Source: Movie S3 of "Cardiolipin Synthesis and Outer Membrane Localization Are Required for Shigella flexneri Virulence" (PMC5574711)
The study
The authors make S. flexneri mutants in genes for cardiolipin (a membrane phospholipid) synthesis or transport and test how they behave during infection of cultured human epithelial cells.

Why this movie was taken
It is one of a set of live recordings of different strains, including wild type. According to the caption, this one shows the pbgA mutant, which lacks the C-terminal part of PbgA; the Salmonella homologue transports cardiolipin to the outer membrane. The strain is taken from the caption and file number; no label in the frames confirms it. The host cells are HT-29 human intestinal cells expressing plasma membrane-targeted YFP; the bacteria express IPTG-inducible CFP. Single panel, spinning-disc confocal z-stacks, shown in grey on black; the channel is not labelled, and host cell outlines are not evident in the first and last frames. One frame every 2 min for about 6 h, starting 2 h postinfection; the printed clock runs from 0:00 to about 5:56. Scale bar 10 µm.

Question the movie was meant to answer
How do bacteria of this strain grow, divide and move in the host cells over time, and do they reach neighbouring cells?

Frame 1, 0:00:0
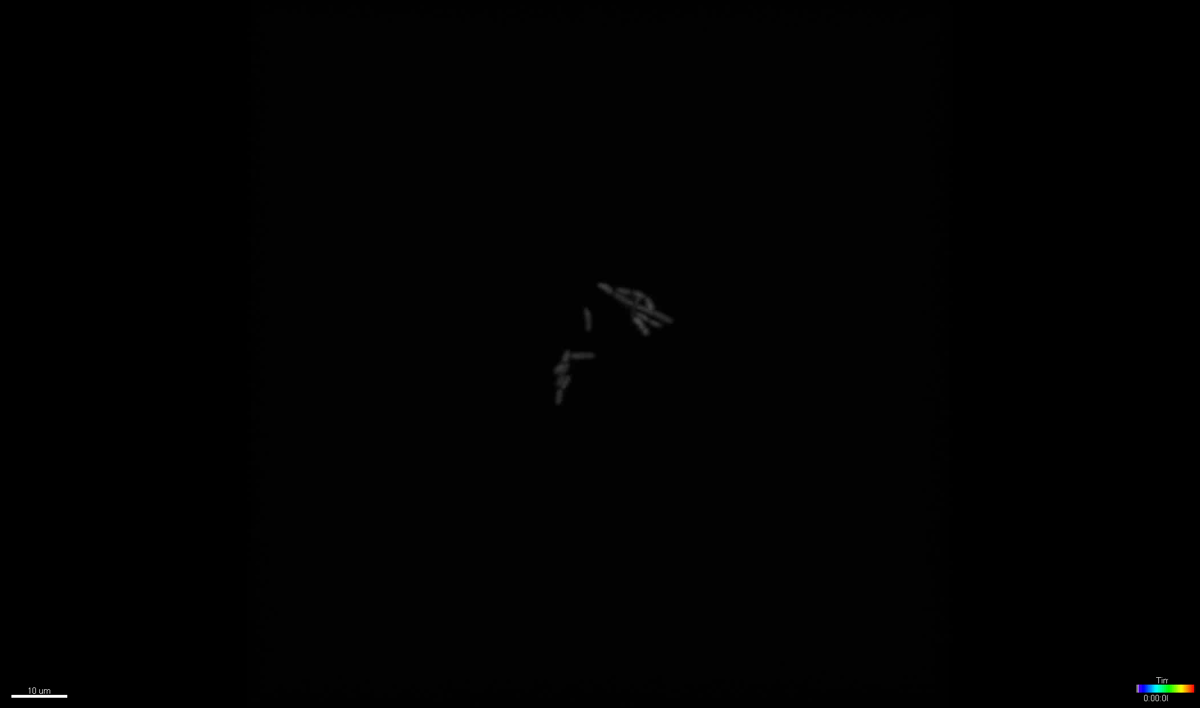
Shigella flexneri, a cytosolic pathogen, is at an early stage of colonising HT-29 epithelial cells. In work on wild-type bacteria, the type III secretion system drives uptake and helps rupture the entry vacuole, after which the rods grow and divide in the cytosol. IcsA, concentrated at one pole, recruits host N-WASP and Arp2/3, and the resulting actin tail propels the rod. Motile bacteria push protrusions into neighbouring cells, then escape the double-membrane vacuole to start again. Cardiolipin tends to gather at curved poles and septa, so losing the C-terminal part of PbgA, which presumably delivers it to the outer membrane, could disturb division, polar IcsA function or spread. The movie tests which steps still work.

At 2 h postinfection, roughly a dozen or more CFP-expressing bacteria lie in two small clusters with a lone rod between them, so some multiplication has probably already occurred, though several bacteria may have entered together. Most rods are about 2–5 µm long; the longer profiles in the upper cluster could be elongated cells, undivided pairs or overlapping rods. CFP is dim, perhaps because induction is recent. Without visible host membranes or actin, one frame cannot show whether the clusters share a cell or any bacterium is motile.

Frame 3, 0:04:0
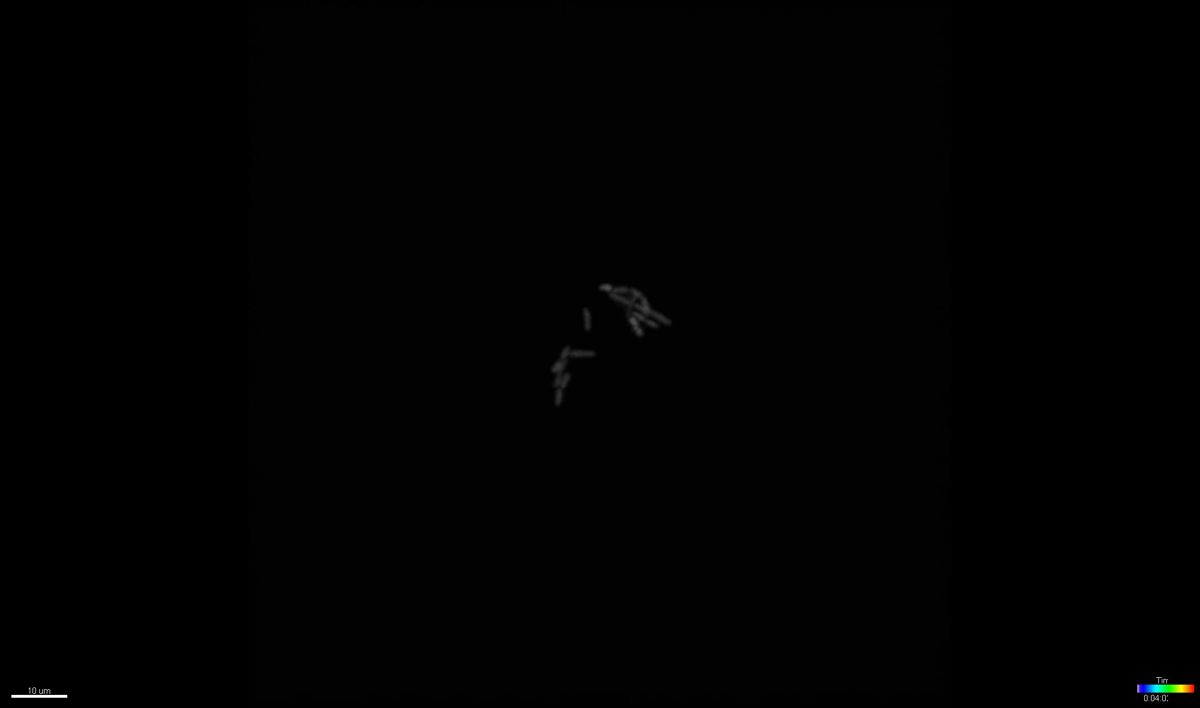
None of the bacteria makes a sustained actin-driven run over these 4 min: both clusters and the lone rod between them stay essentially where they were. In other work, *Shigella* on actin tails typically moves several micrometres per minute, so a steadily propelled rod should have left its group by now. A short out-and-back movement could still be missed.

The rods do shift and tilt by up to about a micrometre. In the smaller cluster, two neighbours that had blurred together now lie distinctly side by side, and in the larger one a rod at the outer end has drawn slightly inward. Growing neighbours pushing on each other, or host cytoplasm and cytoskeleton moving around them, probably explain this. Rotation in depth could also separate the pair, so this is not clear evidence of a division.

The interval is too short to judge growth: at a doubling time of around 40 min, a rod would lengthen by only a few tenths of a micrometre. It is also too early to call the mutant non-motile.

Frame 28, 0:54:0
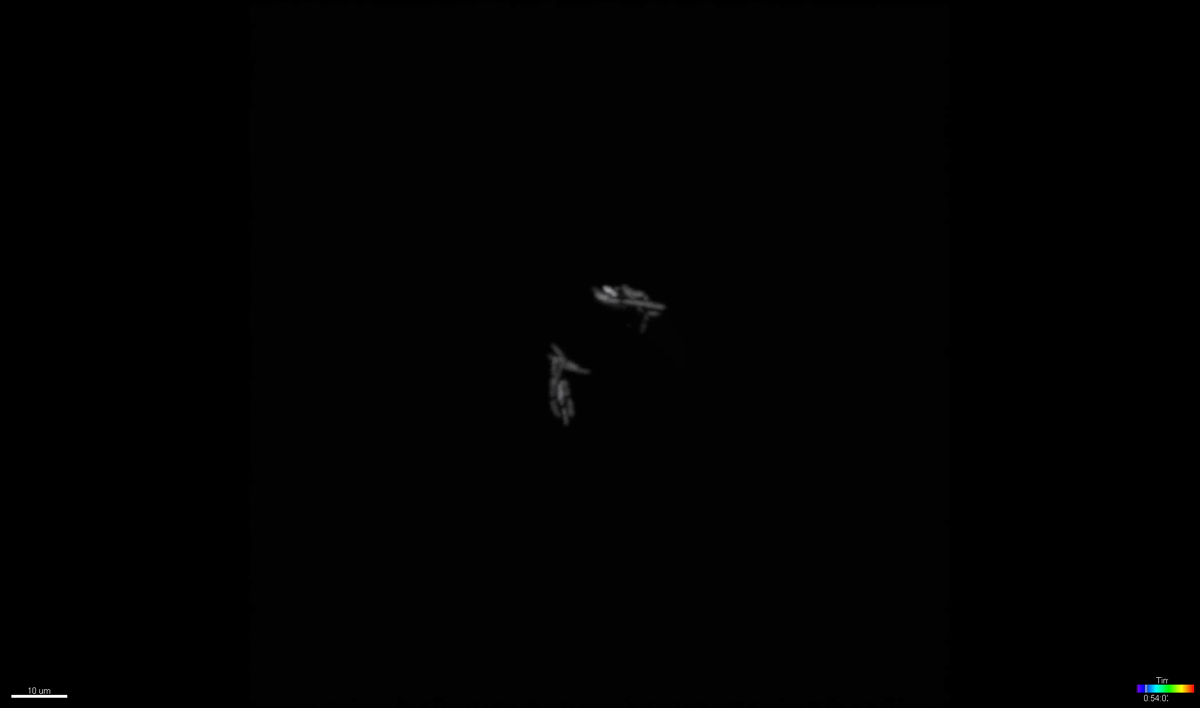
The mutant is growing and dividing inside the host, so losing the PbgA C-terminus has not blocked intracellular multiplication, but some of its bacteria lose their CFP. The lone rod keeps a steady signal to 0:06, drops in place to about a quarter of it at 0:08 and is gone at 0:10, while its neighbours stay bright. It therefore did not travel away on an actin tail; it probably lysed, although dropping out of the imaged depth is possible.

In the upper cluster, an outer pair foreshortens to spots. A separate rod becomes visible beside the last spot, which collapses between 0:42 and 0:44 and leaves only a faint speck. By 0:46–0:48 a very faint diffuse signal has appeared beside that cluster. CFP released into the host cytosol would fit this timing, so the spot probably died rather than tilted.

The lower cluster lengthens from about 10 to 14 µm and gains short rods packed side by side. Its sideways-pointing bacterium shows a gap by 0:12, consistent with division. Daughters staying beside their sisters suggests that growth, not propulsion, expands the microcolony. A profile about 7 µm long in the upper cluster could be an elongated cell or an unseparated pair. Neither cluster seeds a distant focus.

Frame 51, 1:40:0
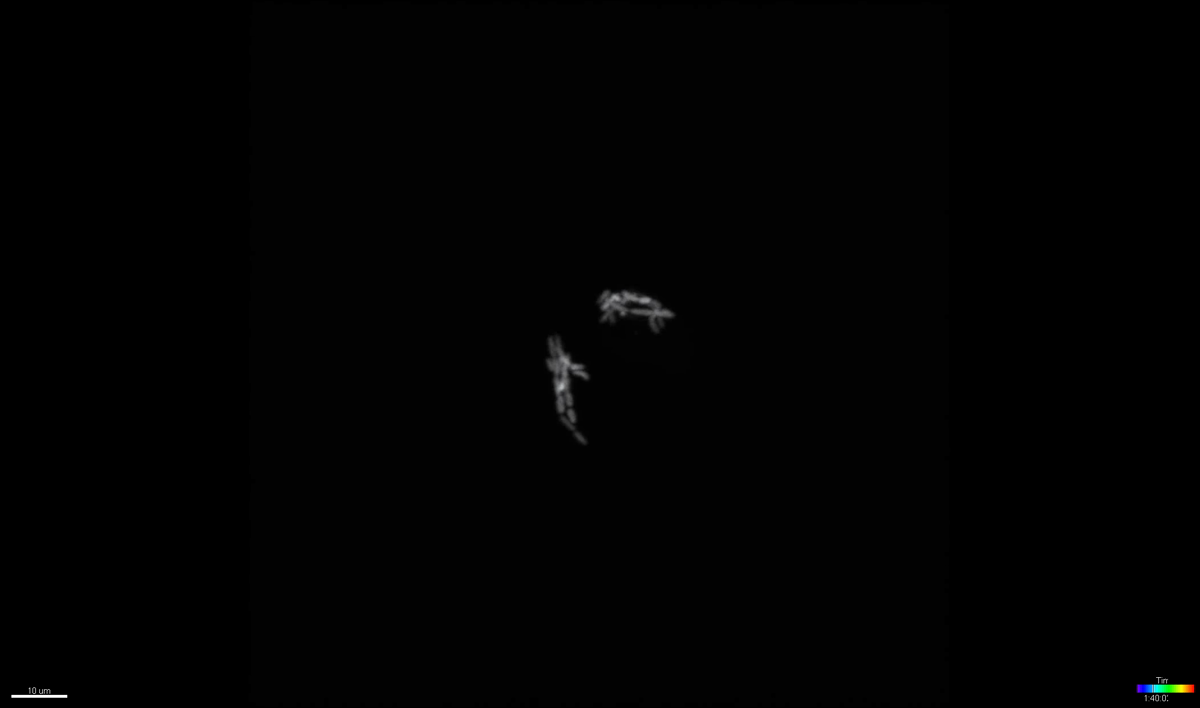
The mutant keeps multiplying, but its daughters stay with their sisters, so the microcolonies enlarge without dispersing. The lower one lengthens from about 14 to 20 µm as rods grow and divide mostly along its axis. At its far end, a curved rod elongates and by about 1:32 shows a clear gap, leaving two short rods end to end. This tip advances only about 0.1–0.2 µm/min in the last 16 min, as expected if growth pushes it outward and far slower than typical actin-tail motility. The sideways bacterium becomes two short rods abreast by 1:16, probably daughters sliding past each other, although a neighbour tilting into view is possible.

In the upper microcolony, more short rods fan out at one end while its overall length barely changes. A profile about 7–8 µm long persists, so delayed separation remains possible, but most rods are short, arguing against a general division block.

The faint diffuse signal beside the upper group now spreads over an area roughly 16 µm across with a definite limit, and stays apart from the lower group. It probably marks the cytosol of the upper group's host cell. No distant focus appears over 100 min. Defective actin motility would fit, but actin is not visible, so the failing step remains unknown.

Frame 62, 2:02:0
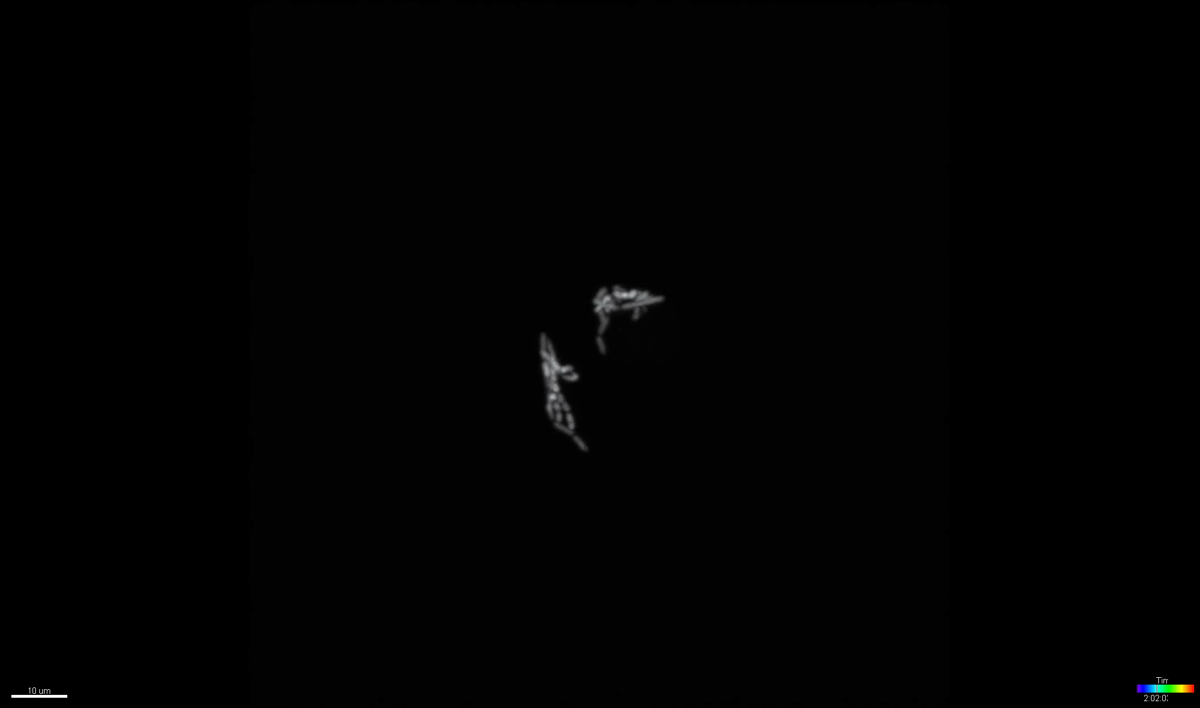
The mutant's upper microcolony sends out a short file of bacteria, the most directed movement so far. From its fanned end, a dim rod advances toward the lower group by about 5 µm between 1:40 and 1:54, then nearly stalls. A gap resolves behind it, leaving two rods end to end. At roughly 0.4 µm/min, this is too much displacement for one rod's elongation alone, yet slow for typical actin propulsion. Siblings probably push or swing the file outward, perhaps along a host constraint; weak actin-driven movement or tilting from depth remain possible. The file runs along the side of the faint diffuse signal that probably marks the host cytosol rather than projecting well beyond it, so nothing here identifies a protrusion into a neighbour.

The lower microcolony widens as rods near its far end splay side by side, while its tip gains only about 1 µm. Most rods remain short, so septation continues. The long profile in the upper group stays about 7–8 µm, with little lengthening over an hour, and may be a filament or unseparated chain. Neither microcolony has released a bacterium to found a distant focus.

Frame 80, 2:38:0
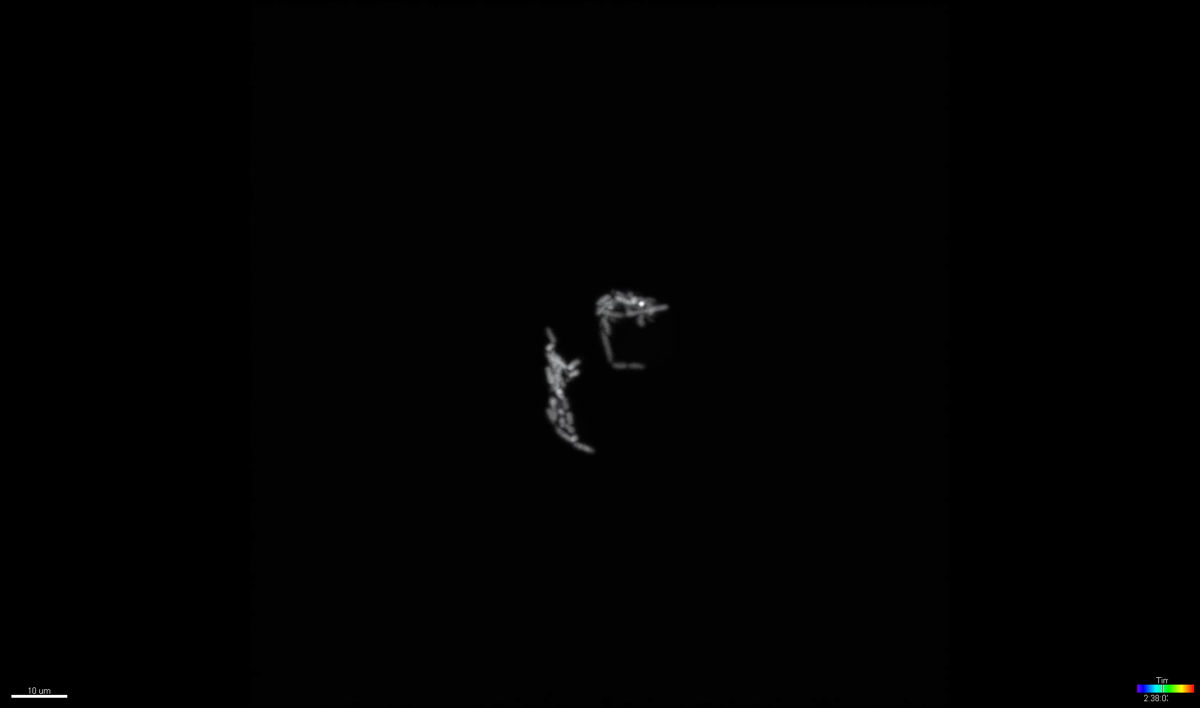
The file from the upper microcolony extends by growth and division rather than by an actin-driven run. Its end rod lengthens from about 3 to 5.6 µm and by 2:38 has a central gap, so it has divided or nearly so, suggesting a doubling time of roughly 35–40 min. The bacterium behind it also roughly doubles in length, then a gap appears along it. The junction between them advances only about 0.15 µm/min, strengthening the case for growth pushing.

The end rod meanwhile pivots to nearly a right angle, still joined to its sister or in contact with it. It comes to lie along the limit of the faint diffuse signal, which probably fills the host cytosol, so the rod is most simply being deflected along the inner side of the cell's edge. The membrane itself is not seen.

The lower microcolony keeps adding short rods but barely lengthens, with a slender rod exposed at its upper end. A compact bright spot arises in the upper group by 2:32, perhaps a rod on end or a rounded cell. No separate focus appears.

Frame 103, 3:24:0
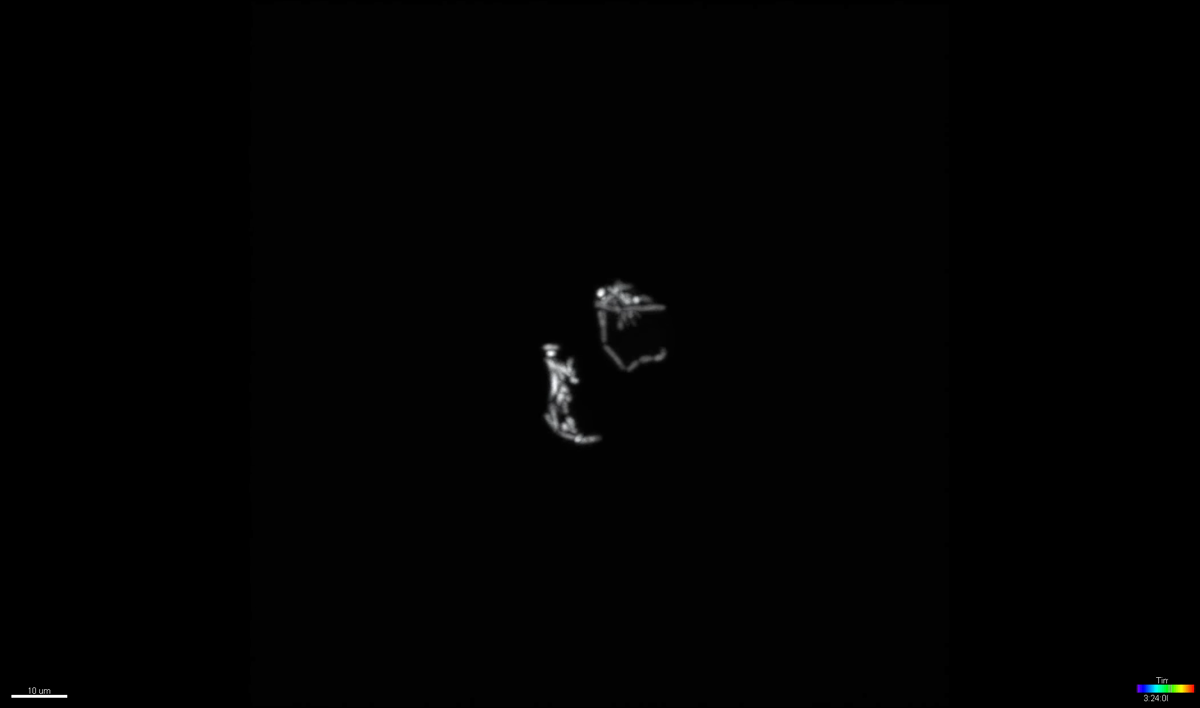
The mutant's chain now buckles as its bacteria grow, which supports growth pushing rather than actin propulsion. The file from the upper microcolony gains roughly 5–6 µm of contour length, but its first corner advances only about 3 µm. The upright part folds from about 3:00, and by 3:24 the outer bacteria form a zigzag of short rods with the tip turned back toward their parent group. Daughters thus separate at septa but stay end to end. The chain follows the limit of the faint diffuse host signal, which fills the space between it and the parent group, so it probably bends along the host cell's edge. Free CFP could also enter a nucleus, so bending around one is not excluded. Growth is slower than the 35–40 min doubling I inferred from one rod, unless some of the chain has tilted in depth.

The lower microcolony shortens by about 4 µm and brightens, its upper-end rod giving way to bacteria lying crosswise; rods probably stack in depth, with CFP accumulation also possible. A straight profile about 11 µm long in the upper group lengthens little after 2:46, so it could be a filament or aligned chain. No new focus appears.

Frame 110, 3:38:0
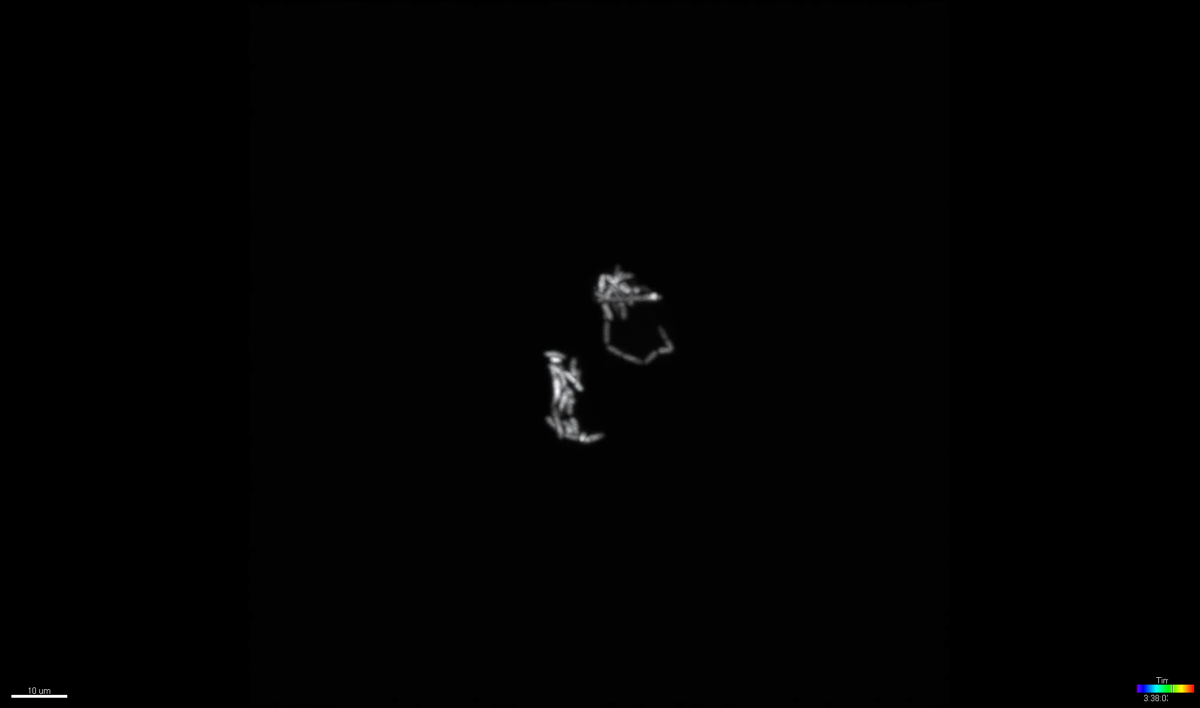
The mutant's chain keeps lengthening without dispersing, and it now curls into an open polygon around a space roughly 10 µm across. That space holds faint diffuse signal, probably CFP in the host cytosol, which ends close to the chain, so the bacteria more likely line the cell's edge than surround an empty hole. The chain gains about 3–4 µm of visible length, and gaps between rods in its upright part become clearer, so daughters seem to stay end to end as they separate. The end profile lengthens from a stub to about 4 µm and points back toward the parent group. That is too fast for growth alone, so the rod probably tilts out of depth.

The upper microcolony rises about 1.5 µm away from the lower group while the chain's first bend stays put. Its upright part is therefore drawn out, which explains some of the added length without growth; reshaping of the host cell probably does this. Meanwhile the free end of the long straight profile abruptly doubles in brightness at 3:34–3:36, as a bacterium turning upright or starting to round up would.

The lower microcolony mainly rearranges: crosswise rods tilt, neighbours near its far end resolve, and its tip stays put. No new focus forms.

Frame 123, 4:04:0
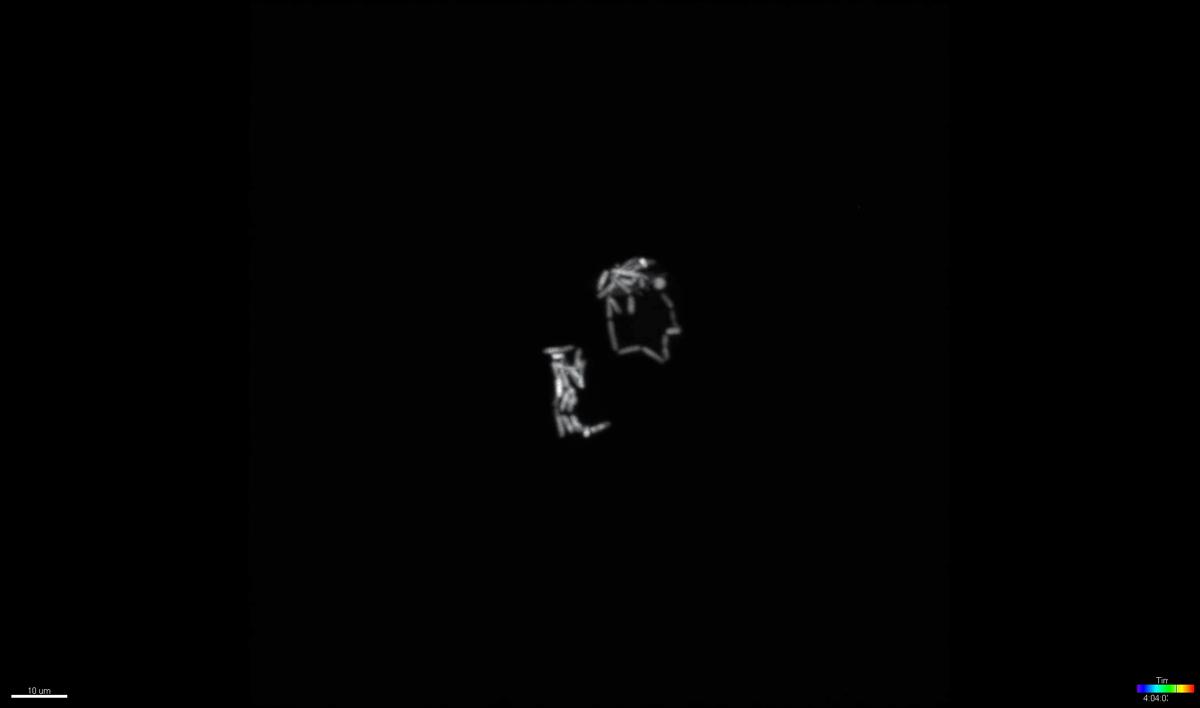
The mutant's chain has grown nearly into a ring, its free end curling back to its parent microcolony instead of leaving it. Its visible contour increases from about 23 to 31 µm, with gaps resolving between short rods, so growth and division continue, although tilting from depth may add some of that length. By 3:56 the tip nears the opposite side of the upper group. The base of the ring then folds inward, and a bright spot at its outer corner becomes a short rod pointing outward by 4:04. This buckling suggests bacteria still pushing on one another with less room to advance. The faint diffuse host signal fills the ring and ends close to it, so they probably press against the cell's edge. The outward rod could be an early protrusion, but it is more simply a kinked or tilting link.

In the upper group, the bright end of the straight profile swells into a round body about 2.2 µm across, twice the width of the rods, while its peak CFP falls. A rod on end should keep its own width, so this is probably a bacterium rounding up as its wall fails. The rest of the profile gives way to short rods.

In the lower microcolony, a crosswise rod lengthens from about 3.7 to 5 µm, while the far-end arm pivots about 2 µm toward the ring. A second, fainter diffuse patch lies in its concave side, separated from the ring's by a dark gap, so the two groups probably occupy different host cells. No separate focus appears.

